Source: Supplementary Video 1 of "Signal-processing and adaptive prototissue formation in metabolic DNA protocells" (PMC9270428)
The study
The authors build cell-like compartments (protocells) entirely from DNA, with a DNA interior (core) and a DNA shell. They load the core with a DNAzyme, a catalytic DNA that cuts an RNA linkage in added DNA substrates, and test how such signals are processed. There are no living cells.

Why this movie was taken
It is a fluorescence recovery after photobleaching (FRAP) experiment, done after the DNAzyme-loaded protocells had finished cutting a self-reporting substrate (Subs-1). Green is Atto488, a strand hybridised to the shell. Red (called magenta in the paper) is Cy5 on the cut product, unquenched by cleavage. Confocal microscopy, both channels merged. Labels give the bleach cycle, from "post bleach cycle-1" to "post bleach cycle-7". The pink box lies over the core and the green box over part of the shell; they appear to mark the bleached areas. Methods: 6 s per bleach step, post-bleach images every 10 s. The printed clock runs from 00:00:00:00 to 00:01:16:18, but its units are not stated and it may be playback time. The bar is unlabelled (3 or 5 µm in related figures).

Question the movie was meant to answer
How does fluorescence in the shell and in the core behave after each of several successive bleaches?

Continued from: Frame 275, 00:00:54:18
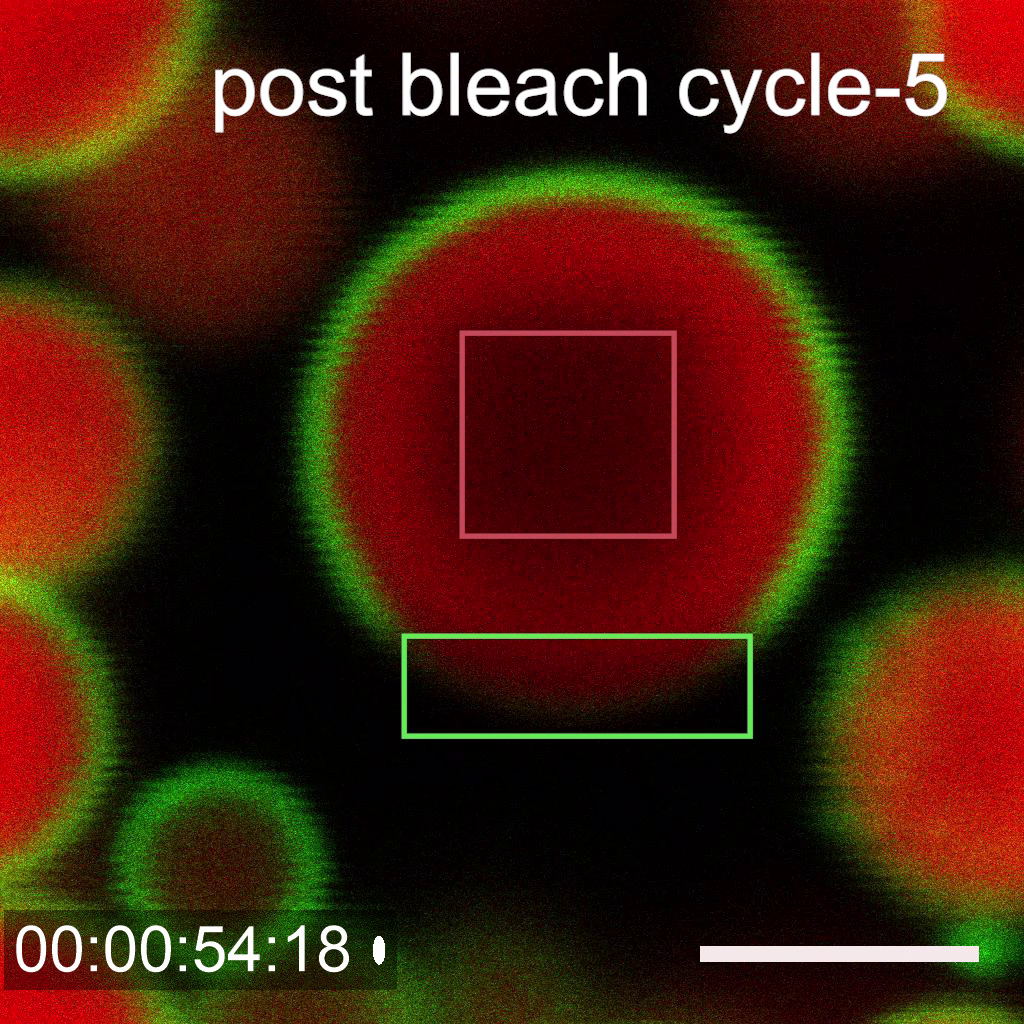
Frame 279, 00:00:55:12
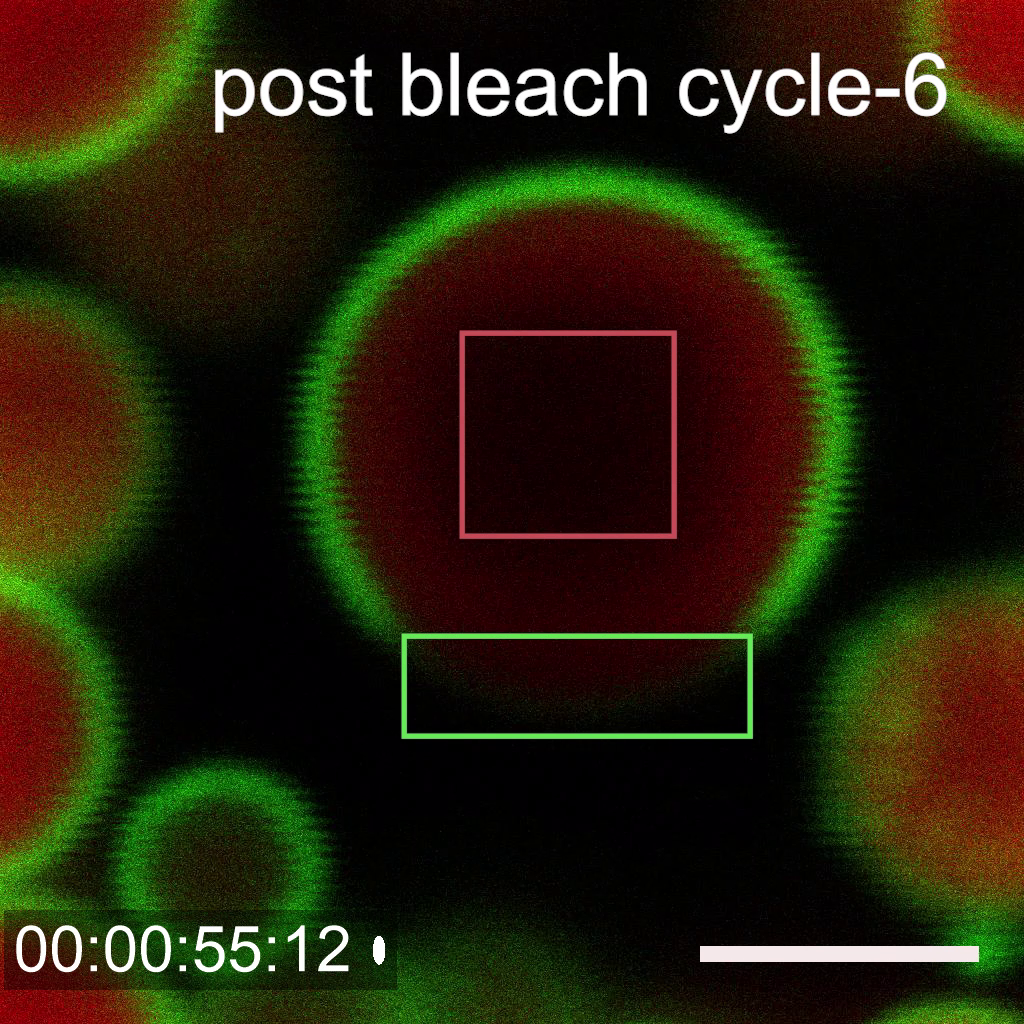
The sixth bleach again darkens Cy5 product across the whole core, and the signal starts to rebuild. The boxed centre is still close to background, yet it has doubled since the bleach, just as the outer core has. Just before this bleach, the outer core kept a stable step against the dark centre, so its product was not visibly mixing inward. Its abrupt loss now is therefore hard to explain by product passing through the box, and more likely happens in place through spread bleaching light. The early return, in proportion everywhere and with no bright front closing on the box, fits partial escape from a reversible dark state.

The blurred protocell beside the target's upper left loses about 70% of its Cy5, more than protocells farther away, which strengthens the light-spread reading, though not the identity of the dark state. The right-hand neighbour again appears to lose slightly more on its target-facing side, but it is now cut near its cap, with Atto488 shell lying over that side, so this repeat is weak evidence.

Atto488 rises modestly in the unboxed shell as Cy5 falls, consistent with energy transfer. The boxed arc stays dark, so its anchored strands are still not replaced.

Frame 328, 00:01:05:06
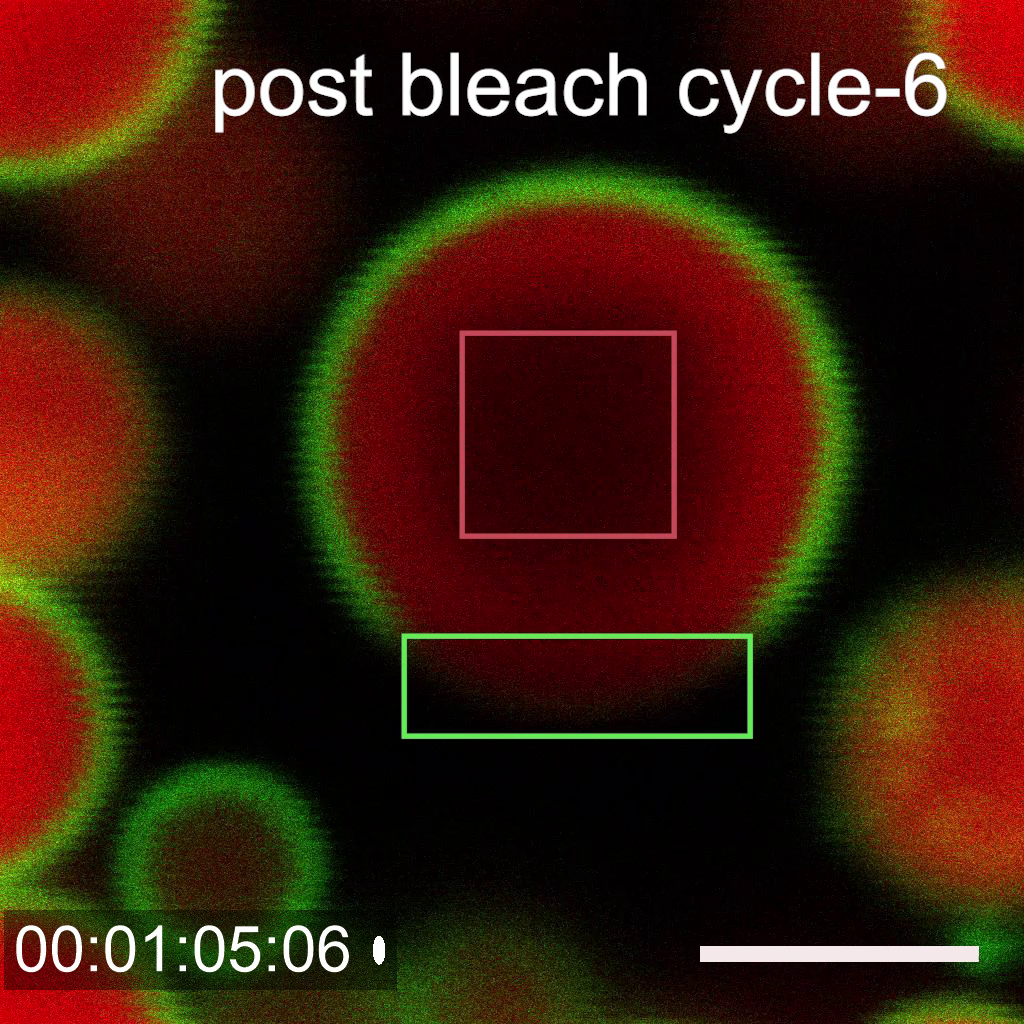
The core regains part of its Cy5 signal and then levels off, with its lost product still concentrated in the centre. Most of the rise comes early. The boxed centre climbs more than fourfold from its post-bleach level, slightly later than the outer core, but ends at less than half the outer signal. Recovery that leaves this gradient standing fits product regaining fluorescence mainly in place from a reversible dark state, with a larger irreversible loss where the light dose was highest. The centre's small relative gain could be deeper reversible darkening there, or a minor mobile share.

The core beside the bleached shell arc also stays dimmer than the opposite side, further evidence that product mixes little across the core. Larger neighbours recover in parallel, but to about nine tenths of their previous plateau and no longer near display saturation. Some of their Cy5 may now be lost for good, although the drifting focal plane contributes for those cut near their caps.

Atto488 fades as Cy5 returns in the target's unboxed shell and, to a similar degree, on the small neighbour, again compatible with energy transfer plus some permanent bleaching. The boxed arc gains no Atto488 from its flanks, so its hybridised strands still appear anchored.

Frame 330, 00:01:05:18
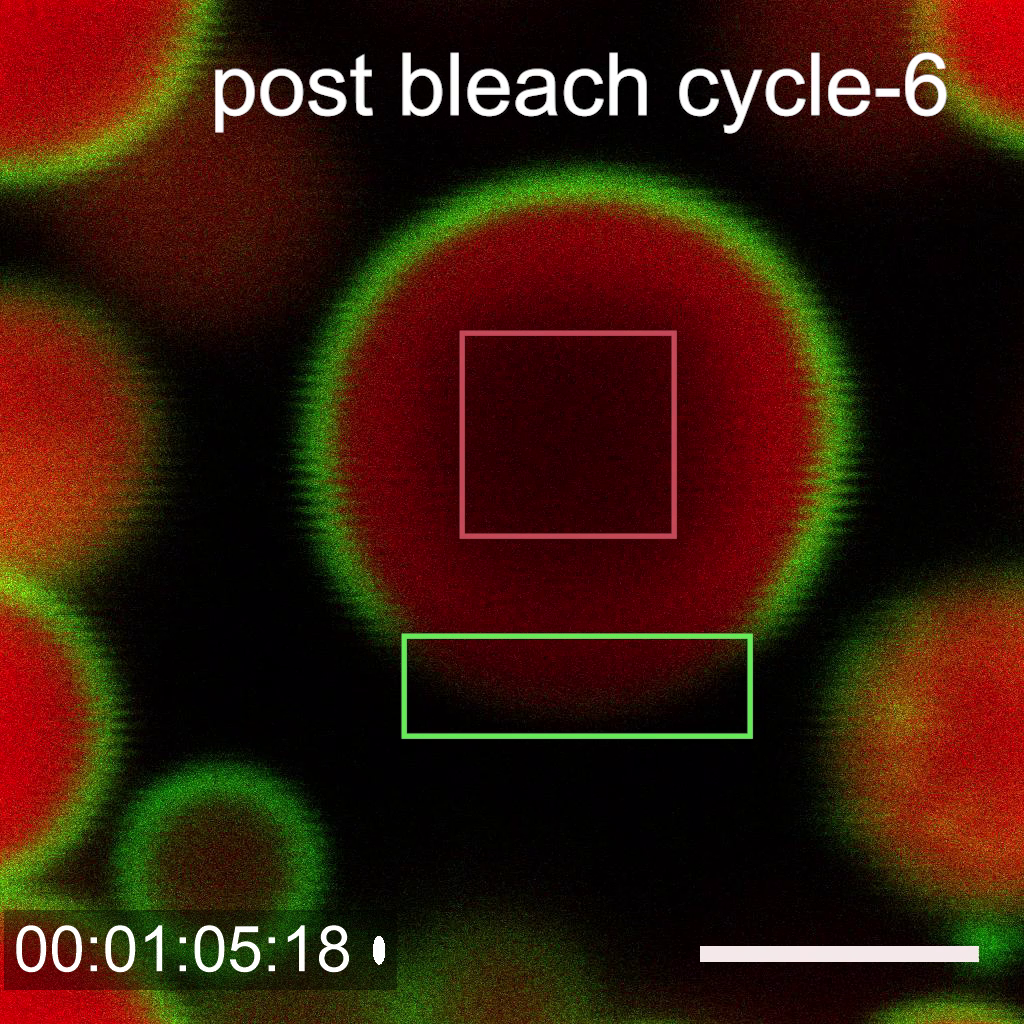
The protocell has reached its sixth plateau, with no change in core or shell beyond frame-to-frame noise. Cy5 product stays low in the boxed centre and higher in the outer core, and the soft boundary between them does not flatten. In free solution, short DNA strands typically cross a few micrometres in well under a second. If successive images here are about 10 s apart, as the methods suggest, freely moving product should have erased this gradient. Most of the remaining product is therefore probably held back by the core, by base-pairing or by crowding within dense DNA, which this movie cannot tell apart. Slow exchange over minutes remains possible.

Larger neighbours also hold steady, so their Cy5 recovery has largely finished. The boxed shell arc gains no Atto488 from its bright flanks, still consistent with strands anchored by hybridisation.

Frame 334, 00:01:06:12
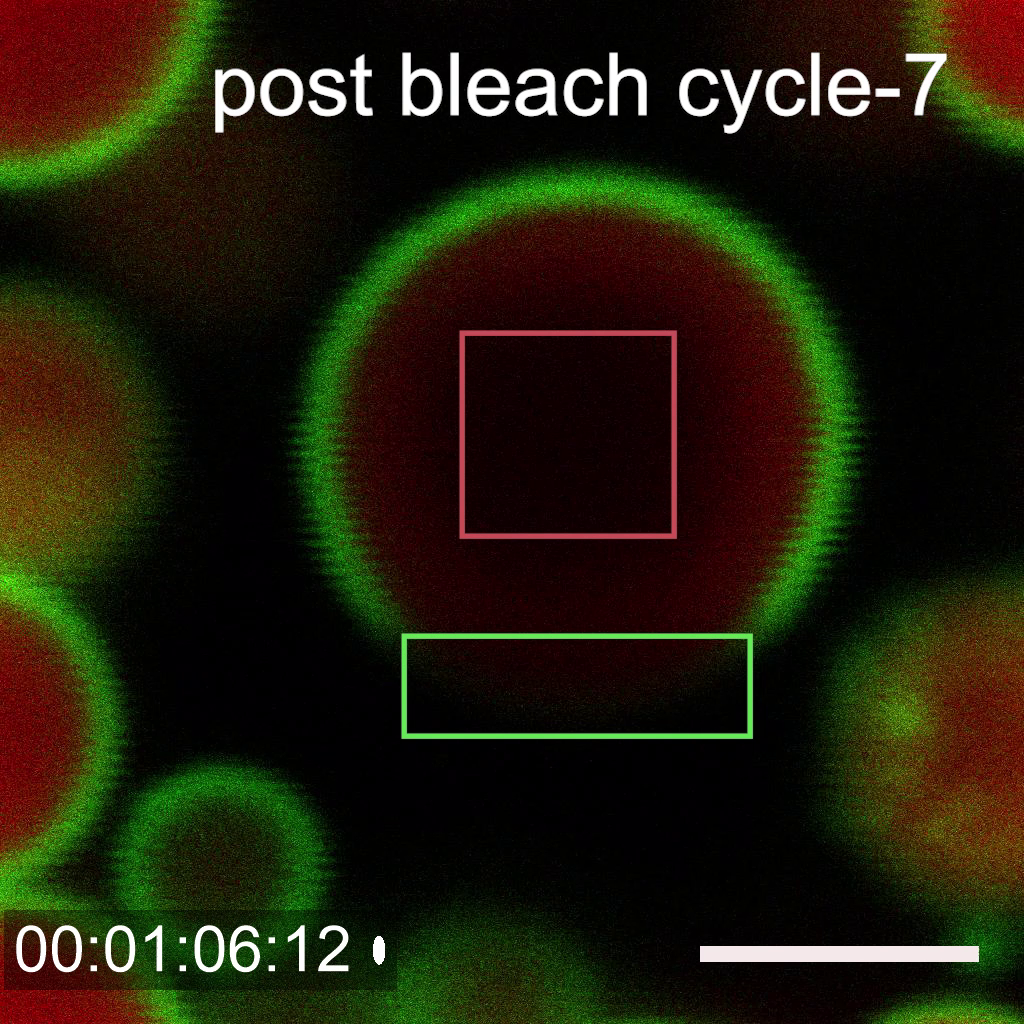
The seventh bleach takes the core's Cy5 product back to near background, and the signal is starting to rebuild. The boxed centre, already low before this bleach, remains almost dark, but both it and the outer core have about doubled. A similar proportional rise with no front moving inward again fits partial escape from a reversible dark state, while the low centre is expected if each dose destroys more Cy5 on product that the core does not readily replace. Neighbours dim in parallel, those nearest the target most, a further repeat favouring spread light.

As Cy5 falls, Atto488 brightens in the unboxed shell, most noticeably along its inner side, where the two signals had overlapped, and hardly at its outer edge. If energy transfer is responsible, some product must lie within about 10 nm of shell strands, so it probably penetrates the inner shell. The merged display could also hide Atto488 wherever Cy5 is strong, and would give the same inner-side pattern, so this stays tentative. The boxed arc stays dark, its anchored strands still not replaced.

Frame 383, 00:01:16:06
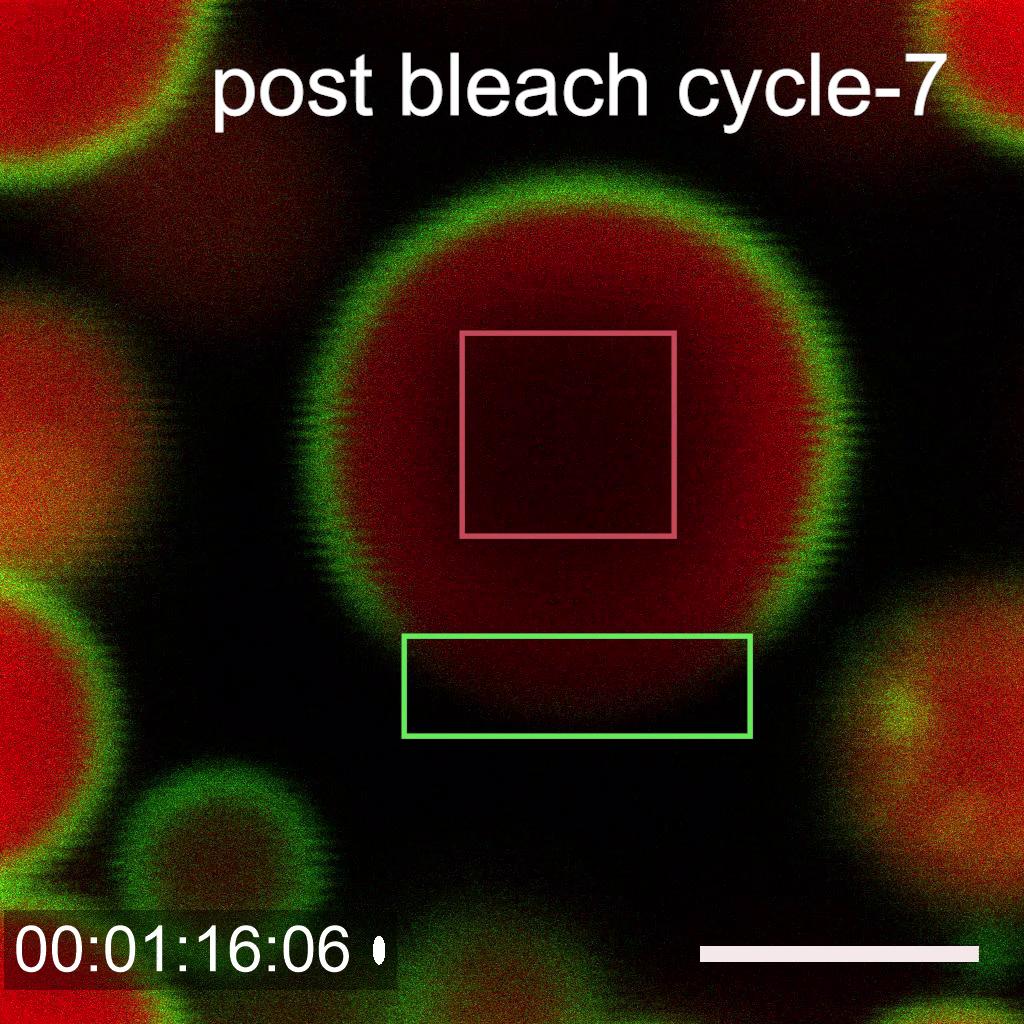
The core makes its last and weakest recovery: Cy5 product regains signal mostly early in the interval, then levels off well below the early plateaus, with the boxed centre still the darkest part at about two fifths of the outer signal. The stepwise decline over seven cycles suggests a finite pool, with little replacement from finished catalysis or from the dark medium. A freely mixing pool should dim evenly, but the loss stays concentrated in the box and beside the bleached shell arc, so slow-moving product plus reversible darkening still fits best. The centre rises a little later than the outer core, so slow exchange of a small share is not excluded.

Larger neighbours recover in parallel but also stay well below their early plateaus. Bleaching light has therefore probably cost them some Cy5 permanently too, though the drifting focal plane contributes.

The bleached shell arc remains dark to the end, at about a twentieth of the unboxed shell's Atto488, as expected of strands anchored by hybridisation. The unboxed shell fades modestly as Cy5 returns, consistent with energy transfer. Separate channels and a no-bleach control would be needed to confirm these readings.

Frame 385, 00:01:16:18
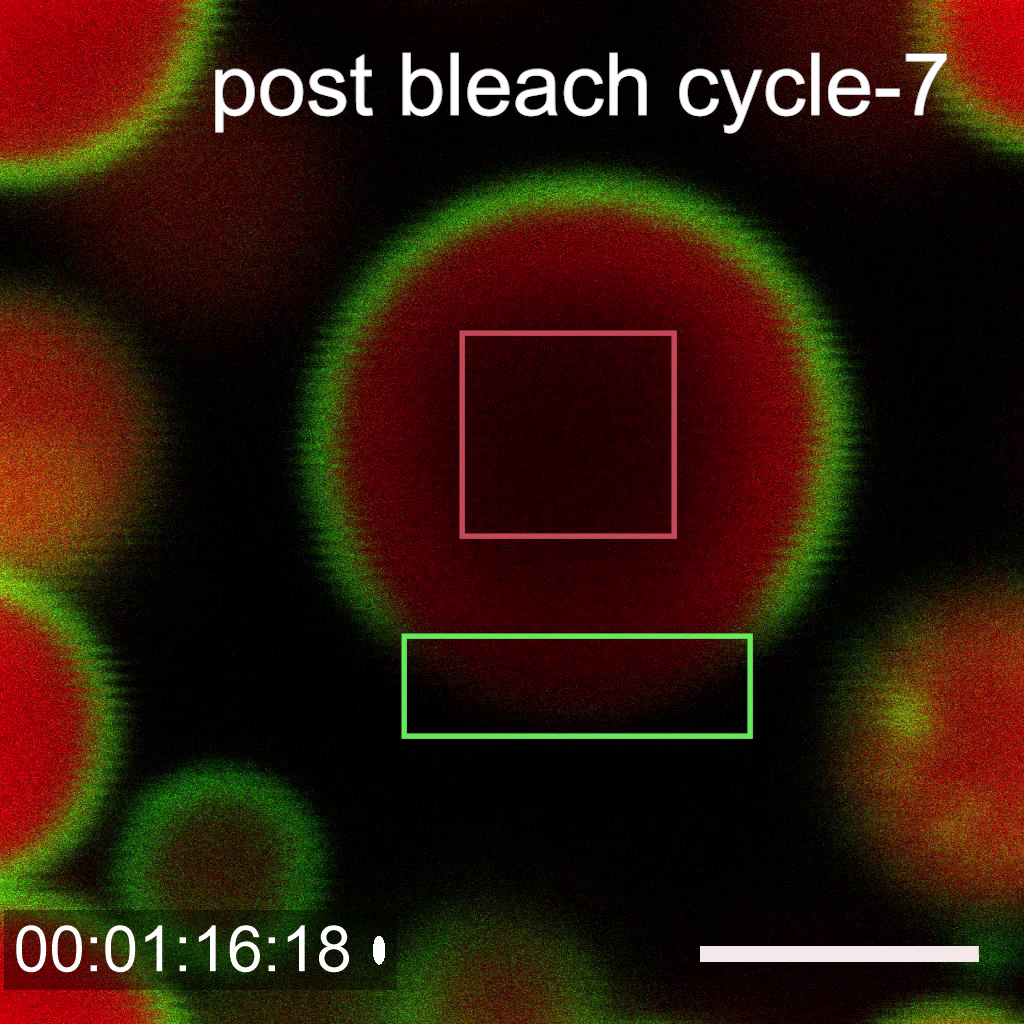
The protocell ends at its seventh plateau, with neither Cy5 in the core nor Atto488 in the shell changing beyond frame-to-frame noise. The gradient from the nearly dark boxed centre to the brighter outer core persists. Most remaining product is therefore probably held by the core DNA, though exchange slower than this short interval remains possible.

Across the seven cycles, the bleached shell arc never visibly regains Atto488, as expected of strands anchored by hybridisation. The core recovers each time, but less completely, and least in its centre. Return of reversibly darkened Cy5 explains this pattern best, because the boxed centre, outer core and separate neighbours recover on nearly the same timescale; a minor share of mobile product may add to it.

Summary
These DNA-only protocells hold DNAzyme in a core surrounded by an Atto488-labelled shell. The DNAzyme has finished cutting Subs-1, so Cy5 reports stored product. In the first frame (00:00:00:00), the target core has little Cy5 signal beyond as well as inside the box, whereas Atto488 is dim mainly in the boxed shell arc. By 00:00:09:12, the core is bright again but the arc is not.

Six more bleaches repeat this, at 00:00:11:00, 00:00:22:00, 00:00:33:00, 00:00:44:00, 00:00:55:00 and 00:01:06:00. The core recovers mostly early in each cycle, then levels off. From cycle 2 its centre stays clearly darker than its rim, and the later plateaus fall, to the lowest at 00:01:16:18. The arc never refills and loses more Atto488 at each bleach, from about half of the unboxed shell's signal to about a twentieth. Its strands are therefore probably anchored by hybridisation. Neighbouring cores dim and recover alongside the target. The boxed centre, outer core and neighbours reach half-recovery at nearly the same time, typically about four images after a bleach, or some 40 s if images are 10 s apart. The Cy5 recovery is therefore probably mostly reversible darkening, with at most a minor share of exchange.

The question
The movie answers this clearly for behaviour and partly for mechanism. After every bleach, the boxed shell arc stays dark in Atto488 (00:00:21:18, 00:00:43:06, 00:01:16:18). The core regains Cy5 after every bleach, to near display saturation in cycle 1, then progressively less, and least in its centre (compare 00:00:09:12, 00:00:21:18, 00:00:43:06 and 00:01:16:18). From cycle 2 on, each plateau in the box reaches about 70 to 80% of the one before, against about 80 to 95% in the outer core.

Mobile product drawing on a finite pool could explain repeated, shrinking recovery. However, the lasting central deficit, the shared timing and the parallel neighbour recovery mean that diffusion alone does not. Reversible dark states are known to inflate apparent mobility in FRAP with fluorescent proteins (PMC4169462). Display saturation, the missing pre-bleach frame, a focal plane that drifts clearly from cycle 4, and the uncertain clock prevent reliable mobile fractions or rates.

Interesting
1. Unboxed shell Atto488 brightens when Cy5 falls and fades as Cy5 returns, in all seven cycles for the fade, on top of a slower lasting decline. The change is strongest on the shell's inner side. Energy transfer would mean that product reaches the inner shell, within about 10 nm of Atto488. I am confident of the pattern, less of the cause, because mixing of signals in the merged display could look similar. Separate raw channels, Atto488 lifetime imaging, and protocells with unlabelled product would test it.

2. Unboxed neighbours lose and regain Cy5, and the loss grades with distance: in cycle 5, about 85% in the box, 60 to 70% in the nearest neighbours and about 40% in one near the edge of view. Spread light driving a reversible Cy5 dark state is likely, and Cy5 is a known reversible photoswitch (PMC9884076); exchange through the medium is less likely, because the loss is present in the first image and the medium stays nearly dark. Neighbour plateaus also fall over the cycles, so some of their loss is probably permanent, with focus drift contributing. Bleaching an isolated protocell, fixing Cy5 covalently in the core, or changing buffer reductants would test this.

3. The core's dark centre persists through each plateau, and a second deficit grows beside the bleached shell arc, although free short DNA should mix quickly. Product may be base-paired to core DNA or hindered by crowding; I am moderately confident that it is retained. In the last two cycles the centre rises slightly later than the rim, so slow exchange of a small share is possible. Longer, unsaturated recordings, a non-complementary Cy5 strand, and milder bleaching at several temperatures would test this.

